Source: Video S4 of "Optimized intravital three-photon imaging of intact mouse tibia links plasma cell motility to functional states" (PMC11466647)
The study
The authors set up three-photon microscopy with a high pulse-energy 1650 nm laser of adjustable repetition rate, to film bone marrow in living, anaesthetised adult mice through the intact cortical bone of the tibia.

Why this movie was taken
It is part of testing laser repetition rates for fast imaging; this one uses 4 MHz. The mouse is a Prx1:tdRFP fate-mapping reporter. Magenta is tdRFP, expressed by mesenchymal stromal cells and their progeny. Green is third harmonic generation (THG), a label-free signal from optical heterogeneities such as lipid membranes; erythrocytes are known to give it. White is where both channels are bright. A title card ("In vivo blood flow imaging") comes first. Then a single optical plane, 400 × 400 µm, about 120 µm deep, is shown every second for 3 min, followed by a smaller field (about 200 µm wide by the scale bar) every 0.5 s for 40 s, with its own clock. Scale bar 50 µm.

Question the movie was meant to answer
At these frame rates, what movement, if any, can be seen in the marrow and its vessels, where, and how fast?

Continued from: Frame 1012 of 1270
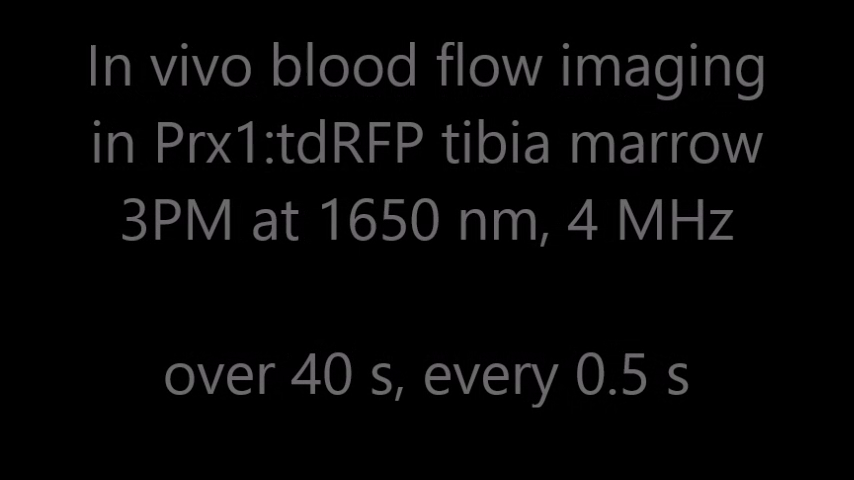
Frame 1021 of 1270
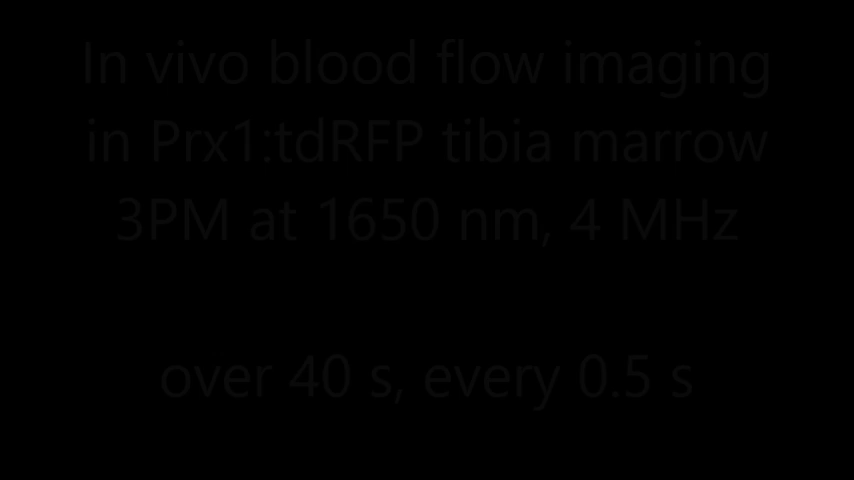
The marrow is still out of view as the title card fades almost to black with no tissue beneath it, so stroma, vessels and blood add no evidence here. Blood speed and direction remain unmeasured, and the near-darkness says nothing about THG or tdRFP in the marrow.

If the coming series does show moving blood, the vessel type will matter for reading it. In other work, marrow arterioles are narrow, about 10 µm or less, and carry blood several times faster than the wider sinusoids. Erythrocytes pass nearly in single file in the narrowest vessels but spread across a sinusoid's lumen, where those near the wall usually lag behind those at the centre. A wide lumen with slower cells along its tdRFP-bordered edge would therefore suggest a sinusoid, and one tracked cell would not give its mean flow.

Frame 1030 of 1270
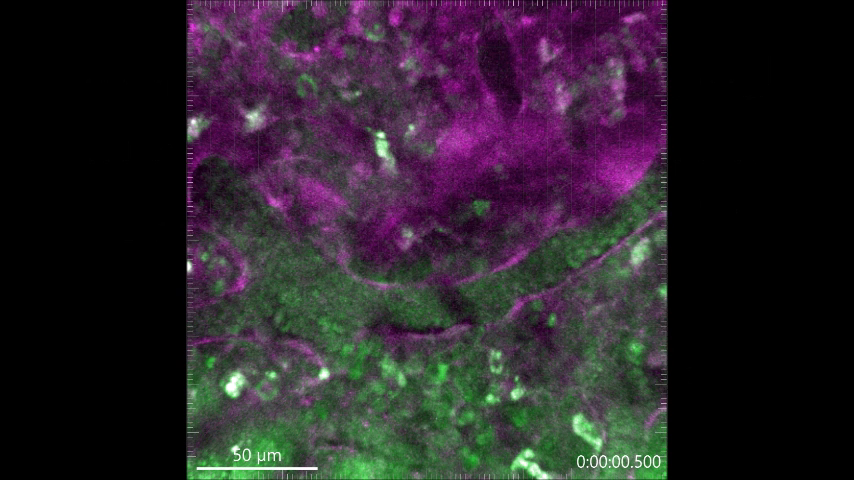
The curved sinusoid is now seen filled with blood, and its contents probably move within half a second. The zoomed field appears to show the vessel beside the tdRFP-rich stroma from the first series. Here it is about 15–20 µm across, opening toward one end into a pool roughly 40 µm wide, probably a confluence of branches. Such a wide lumen with a thin stromal border suits a sinusoid better than an arteriole.

Its THG resolves into closely packed, roughly cell-sized grains, as expected of erythrocytes. Between 0 and 0.5 s, the grains in the narrower arm are rearranged and a dark, erythrocyte-poor gap along the straight wall partly fills, while that wall and the compact bright cell outside it stay put. This favours flow over tissue motion, although one pair of images gives no direction or speed.

A dark bar across the lumen persists, so it is probably a fixed tissue fold or a shadow rather than a passing plasma gap.

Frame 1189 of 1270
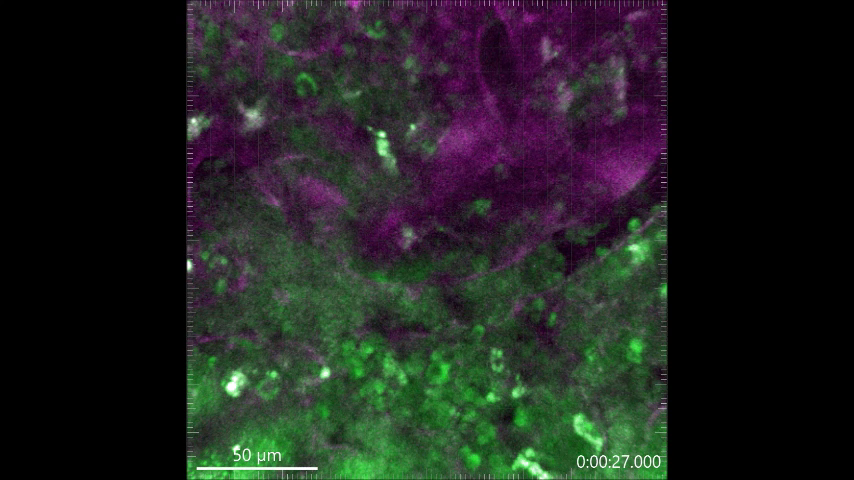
The sinusoid's blood clearly moves, and slower cells move within it. A short erythrocyte-poor gap enters the narrower arm at the field edge by about 2 s and is gone by about 4 s. A larger one, probably plasma, opens along some 50 µm between about 24 and 25 s and persists to 27 s. A single front sweeping in from the edge would need roughly 50 µm per second; out-of-plane loss is possible. A ragged front of packed erythrocytes then stands nearly still on the pool side, and separate cells inside the gap shift only a few micrometres between images, so flow there had probably slowed.

Two small THG bodies stay against the straight wall from about 23–25 s, while the stroma and the cell outside the wall hold their places.

In the pool, round tdRFP-channel bodies about 6–7 µm across travel. One, probably a single body, goes along the pool's border into a side branch leading away from the arm, more than 50 µm between 11 and 21 s (about 5–6 µm per second, in uneven steps). Another, followed from 15.5 s, advances at about 1 µm per second. Such slow, uneven travel suits leukocytes rolling along the wall; their tdRFP-channel signal could be autofluorescence.

tdRFP dims while THG stays constant, suggesting bleaching. The dark bar persists, supporting a fixed structure or shadow.

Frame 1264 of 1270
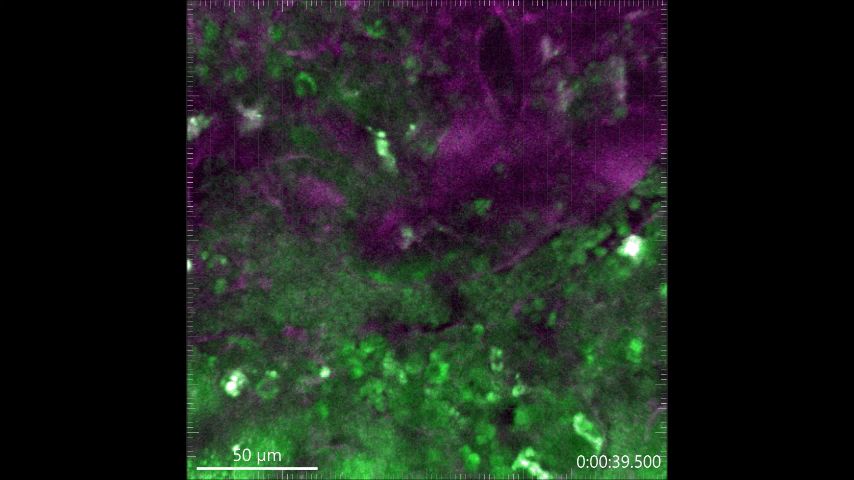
The sinusoid arm refills with blood, confirming that its erythrocyte supply is intermittent. From about 28 s the packed front advances away from the pool, some 25 µm in 2 s (about 12 µm per second), and by 31 s cells appear from the field edge as well, so the gap closes from both sides. This gives the front a speed and a direction; individual cells may have moved faster, and the lasting direction of flow is open. Smaller plasma gaps reappear at 33–35.5 s, partly as a dark strip along the straight wall.

A THG body about 5 µm across keeps its place against that wall until about 34.5 s, some 12 s in all, then shifts about 3 µm and is gone from the spot by 39.5 s. A smaller one nearby stays throughout. They are probably adherent leukocytes or trapped erythrocytes.

In the pool, one round tdRFP-channel body creeps on at about 1 µm per second towards the side branch. Another covers about 14 µm along the border between 38 and 39.5 s. Both are probably rolling leukocytes.

The cell just outside the wall brightens steadily in both channels without travelling. Its neighbours do not, so a shift in depth is unlikely; a change within that cell, perhaps from light absorption, is possible but unproven. The stroma stays put.

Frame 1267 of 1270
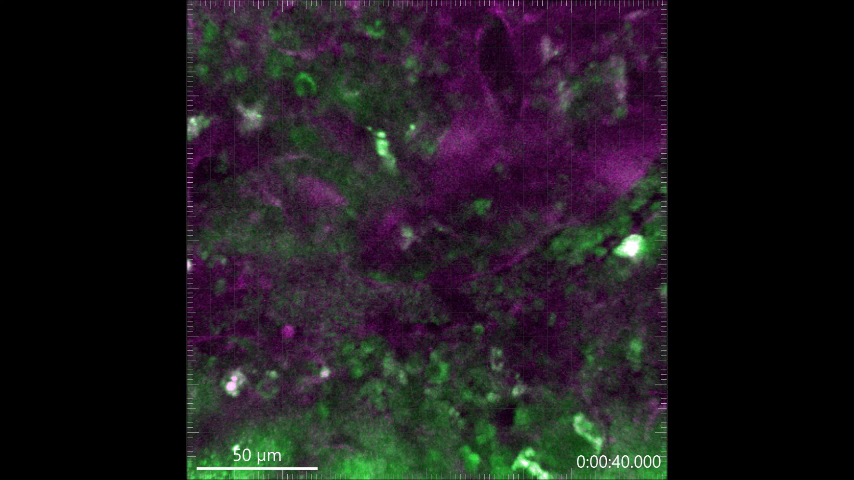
Blood in the sinusoid's narrower arm keeps moving to the end of the series. Erythrocytes seen as separate bodies at 39.5 s have been rearranged into a denser group half a second later, while the compact cell outside the straight wall stays put and one small THG body remains at the wall. Individual cells cannot be matched between the two images, so neither direction nor a new speed follows.

THG also halves across the wide pool and the marrow around and below it, but erythrocytes have not left: the loss starts abruptly at the scan lines crossing the now saturated bright cell, and tdRFP does not fall. Loss of the THG signal alone, perhaps from detector overload, fits best.

The round tdRFP-channel body that was moving along the pool's border now sits sharply at its latest position. It is about 7 µm across, so a paused leukocyte is more likely than a stromal process.

Overall, the movie supports intermittent sinusoidal flow, with one packed front advancing at about 12 µm per second, and probable leukocytes rolling at about 1–9 µm per second, beside stationary stroma. True erythrocyte velocity remains unresolved.

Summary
Marrow sinusoids carry blood through a scaffold of Prx1-lineage stroma and collect new blood cells. In the one-per-second series (0:00 to about 2:59), tdRFP-positive stroma formed a stable mesh beside strongly THG-emitting cortex. Channels bordered by tdRFP-positive strands stayed open and in place, including a curved one 15–20 µm wide, probably a sinusoid. Their THG varied several times more than that of equally bright solid marrow, and three lumens lost and regained erythrocyte signal within seconds, independently of one another. No blood cell could be followed. Compact bright cells near the endosteum stayed within 1 µm, and two probable adipocytes stayed put while the section shifted slightly in depth, mostly early.

In the half-second series, cell-sized THG grains, most likely erythrocytes, packed a narrower arm opening into a wider pool. Erythrocyte-poor gaps, probably plasma, crossed the arm at about 2–4 s and opened along some 50 µm at 24–25 s; the second gap lasted until about 31 s. Round bodies seen in the tdRFP channel, probably leukocytes, moved slowly through the pool. tdRFP dimmed in both series while THG held steady, probably through bleaching.

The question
The movie answers this partly. Blood moves within probable sinusoids: erythrocyte content is renewed, cleared and refilled while the bordering stroma stays in place, in both series. In the arm, a packed front advanced away from the pool at about 12 µm per second at 29–31 s, after standing nearly still for some 3 s; opening of the gap would need roughly 50 µm per second if one front swept through. These are front speeds, not erythrocyte velocity; individual erythrocytes could not be matched between images, partly because neighbouring images appear to be blended, and a lasting direction is unresolved. In the pool, 6–7 µm bodies travelled along the wall at about 1, 5–6 and 9 µm per second, the first two towards a side branch away from the arm. Stroma and compact cells did not travel; near the endosteum, any crawling was below about 1 µm per minute.

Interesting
1. The sinusoid arm lost its packed erythrocytes and regained them within seconds, and other lumens did so out of step. This could reflect intermittent supply, plasma skimming at a branch, or brief stalling upstream. I am confident of the emptying and refilling, but not of its cause. An intravenous plasma dye, fast line scans along the vessel and simultaneous imaging of upstream branches would separate these, with pulse and breathing recorded and anaesthesia varied.

2. Round tdRFP-channel bodies crept through the pool, and two small THG bodies stayed against the arm's wall, one for about 12 s and one to the end. They may be rolling and adherent leukocytes; the wall bodies could also be trapped erythrocytes. Their movement is clear, their identity is not, and the tdRFP-channel signal may be autofluorescence. Labelled anti-Ly6G or anti-CD45, tdRFP-negative littermates, then blocking selectins or integrins, would test this.

3. One compact cell just outside the arm's wall brightened progressively in both channels until saturated, while its neighbours did not change. A change within the cell, perhaps from absorption of the laser light by pigment, is a guess. In the last image, THG fell from the scan lines crossing this cell onward without a fall in tdRFP, which suggests a detection effect and not lost blood. Repeating at lower power, with macrophage and granulocyte reporters and later staining for damage, would help.

